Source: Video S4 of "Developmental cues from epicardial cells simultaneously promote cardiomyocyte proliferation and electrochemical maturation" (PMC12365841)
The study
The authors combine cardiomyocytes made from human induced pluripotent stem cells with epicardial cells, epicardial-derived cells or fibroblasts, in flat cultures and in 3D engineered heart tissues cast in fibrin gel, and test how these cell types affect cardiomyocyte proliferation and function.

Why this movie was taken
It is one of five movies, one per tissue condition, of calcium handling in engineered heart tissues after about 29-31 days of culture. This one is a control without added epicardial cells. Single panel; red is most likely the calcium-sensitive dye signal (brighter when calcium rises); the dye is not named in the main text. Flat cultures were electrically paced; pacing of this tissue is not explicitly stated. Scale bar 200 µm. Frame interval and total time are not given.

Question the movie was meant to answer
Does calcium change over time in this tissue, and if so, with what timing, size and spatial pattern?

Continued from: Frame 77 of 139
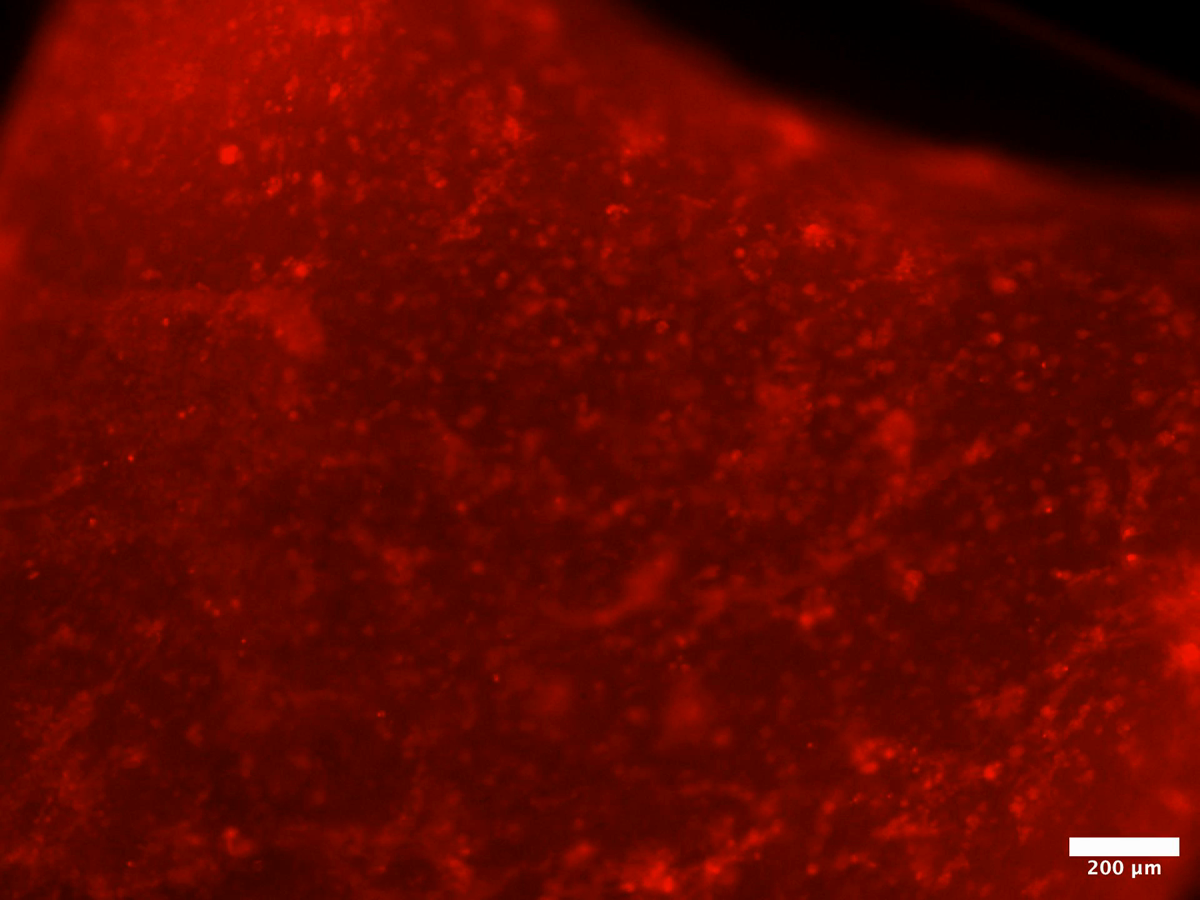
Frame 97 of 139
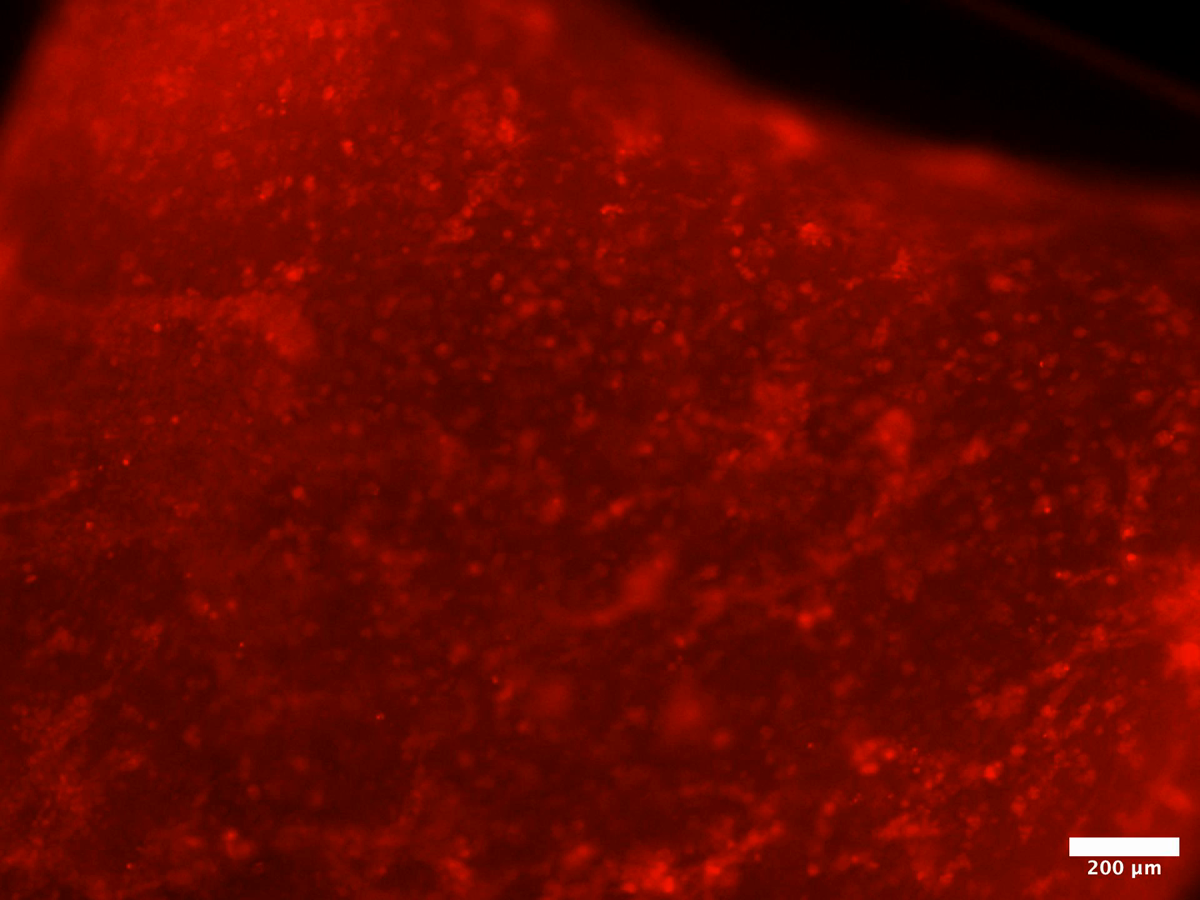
The cardiomyocytes keep their common beat unchanged, while individual cells switch slow calcium signals on and off independently. The tissue-wide transient rises from its trough at frame 91, peaks around frame 94, three beats after the last observed peak, and nears trough level by frame 97. Tissue beside the left cluster is again pulled about 50 µm, furthest at frame 95, and is still recoiling now.

The compact cell that was bright through frames 70-77 has dimmed to near its surroundings by about frame 90. Its recovery argues against lasting calcium overload or simple dye accumulation. By then, another cell roughly 230 µm away has brightened; it was already bright in the first beats and dimmed in between, so this is a return. A cell in the tissue below the left cluster has brightened too, from about frame 84, and both stay bright through the whole beat. Nearby structures keep their sharpness, so a focus change is unlikely. These multi-beat rises could be IP3-receptor-driven release in residual non-myocytes or cardiomyocytes, or spontaneous release in poorly coupled cardiomyocytes. The sites look scattered, with no visible spread between them.

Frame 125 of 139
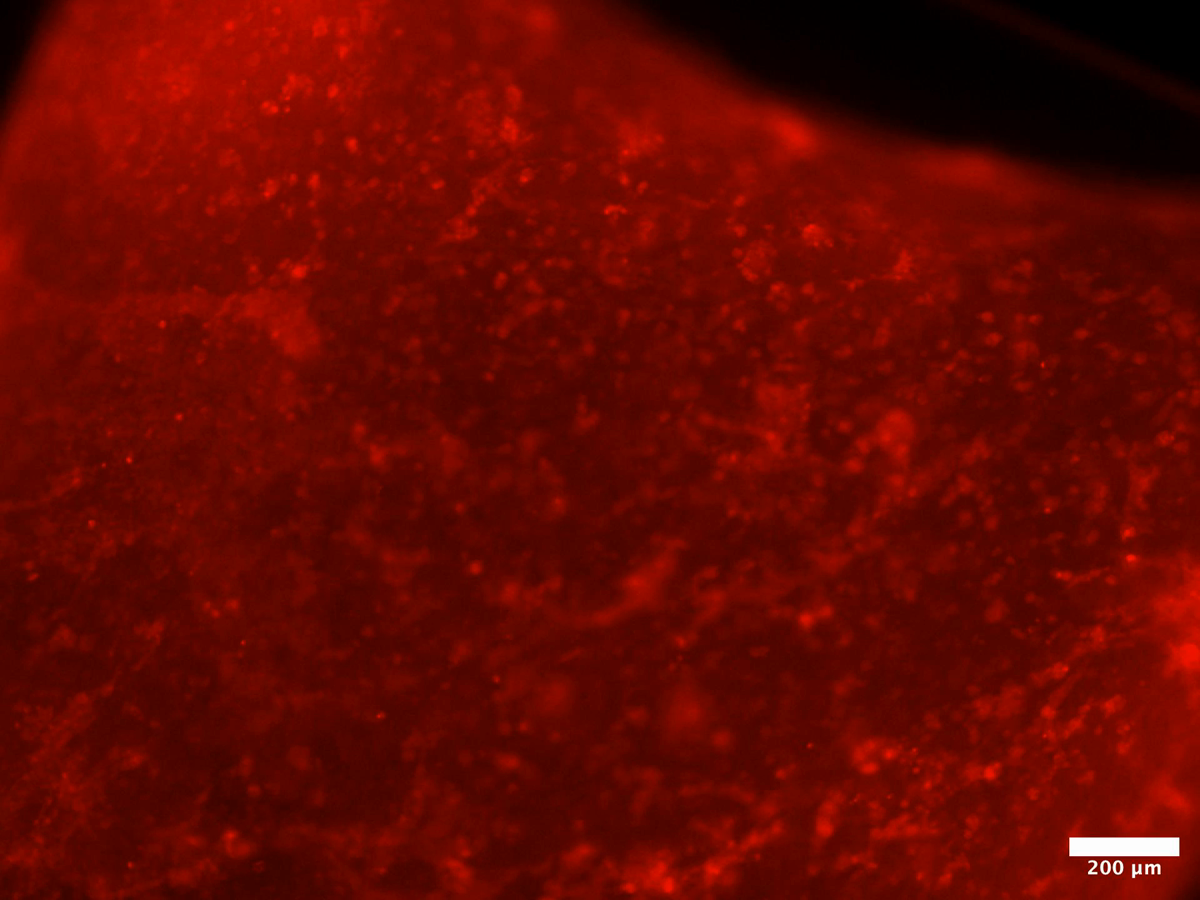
The cardiomyocytes still share the same stable beat. The tissue-wide transient climbs from its trough at frame 118 to a peak near frame 121, four beats of about seven frames after the peak at frames 93-94, and is back near trough level by frame 125. Similar peaks and troughs show no run-down, diastolic loading or alternans, so calcium removal probably still balances entry and release. Tissue beside the left cluster is pulled roughly 50 µm, furthest at frames 122-123, and again recoils fully only as the next rise begins. The right edge again seems to peak slightly after the upper left, a weak hint of conduction delay.

The slow single-cell signals keep changing sites. The cell lit below the left cluster at frame 97 has dimmed, while another patch about 150 µm away is bright by frame 118 and stays so through the beat. This turnover, with the common rhythm unchanged, supports weak coupling of these cells to the beating network; their identity remains unknown.

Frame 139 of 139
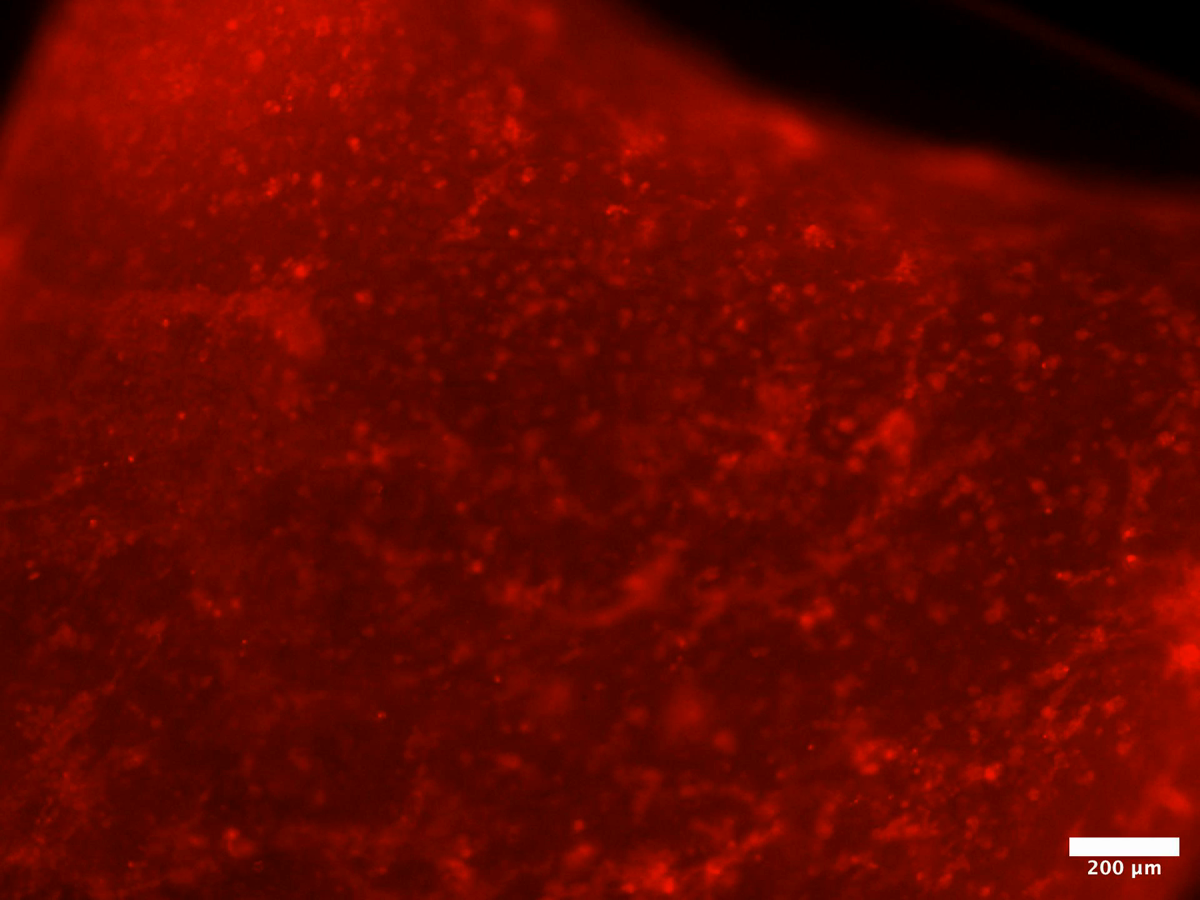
The cardiomyocytes end the movie in the same stable beat. The tissue-wide transient rises from its trough at frame 132 to a peak around frame 135, two beats after the last, and nears trough again by frame 139. Tissue beside the left cluster is pulled about 50 µm, furthest at frames 136-137, then recoils. Across 20 calcium peaks, one every 6.9 frames with almost no jitter, calcium thus leads force with no visible run-down, diastolic loading or alternans. Such regularity suits external pacing, though alone it does not prove it. The right edge again peaks and decays about half a frame after the upper left, which could be conduction delay or slower local handling.

The asynchronous cells have turned over again, and some now fire a second time. A clustered patch in the upper center-right has dimmed since frame 125, while the compact cell right of the left cluster, last bright around frames 43-56, is bright again although the shared transient is falling. The thin strand right of center, bright around frames 18-40, has also relit since about frame 134. Its return about 17 beats later points to a repeatable slow calcium event rather than one-way injury; its elongated shape suggests a residual non-myocyte, perhaps fibroblast-like, though shape alone cannot identify it.

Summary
The cardiomyocytes work as one electrically and mechanically linked tissue. In human iPSC cardiomyocytes, calcium transients depend on L-type channel entry, ryanodine-receptor release and SERCA reuptake (PMC3069979); calcium then activates the myofilaments. Only the dye signal and the motion are visible here; those molecules are inferred.

The first transient rises over frames 1-4, peaks around frames 4-5 and is back at its starting level by frame 8. Tissue still recoils as calcium begins to rise, is pulled from frame 2-3 onward, is furthest displaced around frames 5-6, one to two frames after the calcium peak, and then recoils. Tissue beside the left cluster shifts about 50 µm leftward and 30 µm downward per beat, the center about 20 µm and the lower right under 10 µm.

Twenty beats follow at 6.9 frames each, with almost no jitter and no visible run-down. Meanwhile, scattered cells switch slow signals on and off independently of the beat, from the first beats to the last.

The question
Largely answered, except in absolute units. Calcium, as reported by the dye, rises over about three frames and falls over about four, regularly from frame 1 to 139. The rise is nearly, but not exactly, synchronous: the upper left leads and the lower and right tissue follows by about half a frame, some 7% of the cycle, averaged over all beats. Gain is strongest in the left cluster, upper margin and right edge. Superimposed slow signals appear at single sites throughout.

Pacing is likely: the four companion tissues beat at the same interval to within 0.1%, which independent pacemakers would hardly do. Rate and decay time cannot be given in seconds without the frame interval. Size is only relative, because the dye is uncalibrated and motion and out-of-focus light distort local brightness. S4 versus S5 remains unresolved.

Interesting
1. Some cells show calcium rises lasting several beats, typically about three or four, at scattered sites, and some repeat: the thin strand lights around frames 18-40 and again from about 134, and the cell right of the left cluster around 43-56 and again at 139. About three in ten of the compact spots bright at the start lose more than half their contrast at some time; most persist. They could be residual non-myocytes or poorly coupled cardiomyocytes. I am fairly sure of the events, unsure of cell identity. Test: stain the same sites for troponin T, vimentin and connexin 43, and block IP3 or ryanodine receptors.

2. Shortening is regional although calcium rises everywhere. At peak contraction, tissue between the left edge and the left cluster shortens by roughly 4-5%, while tissue right of the cluster is stretched about 2-3% along the direction of pull. Weaker or differently aligned tissue may thus be pulled by stronger neighbors; local myocyte density or anchorage are guesses. Test: map strain over the whole tissue, then stain for sarcomeres and matrix.

3. The half-frame lag from upper left to lower right affects rise, peak and decay alike. It fits conduction, but regional differences in calcium handling are not excluded. Confidence is moderate for the lag, low for its cause. Test: fast voltage and calcium imaging with contraction blocked, pacing from opposite ends.

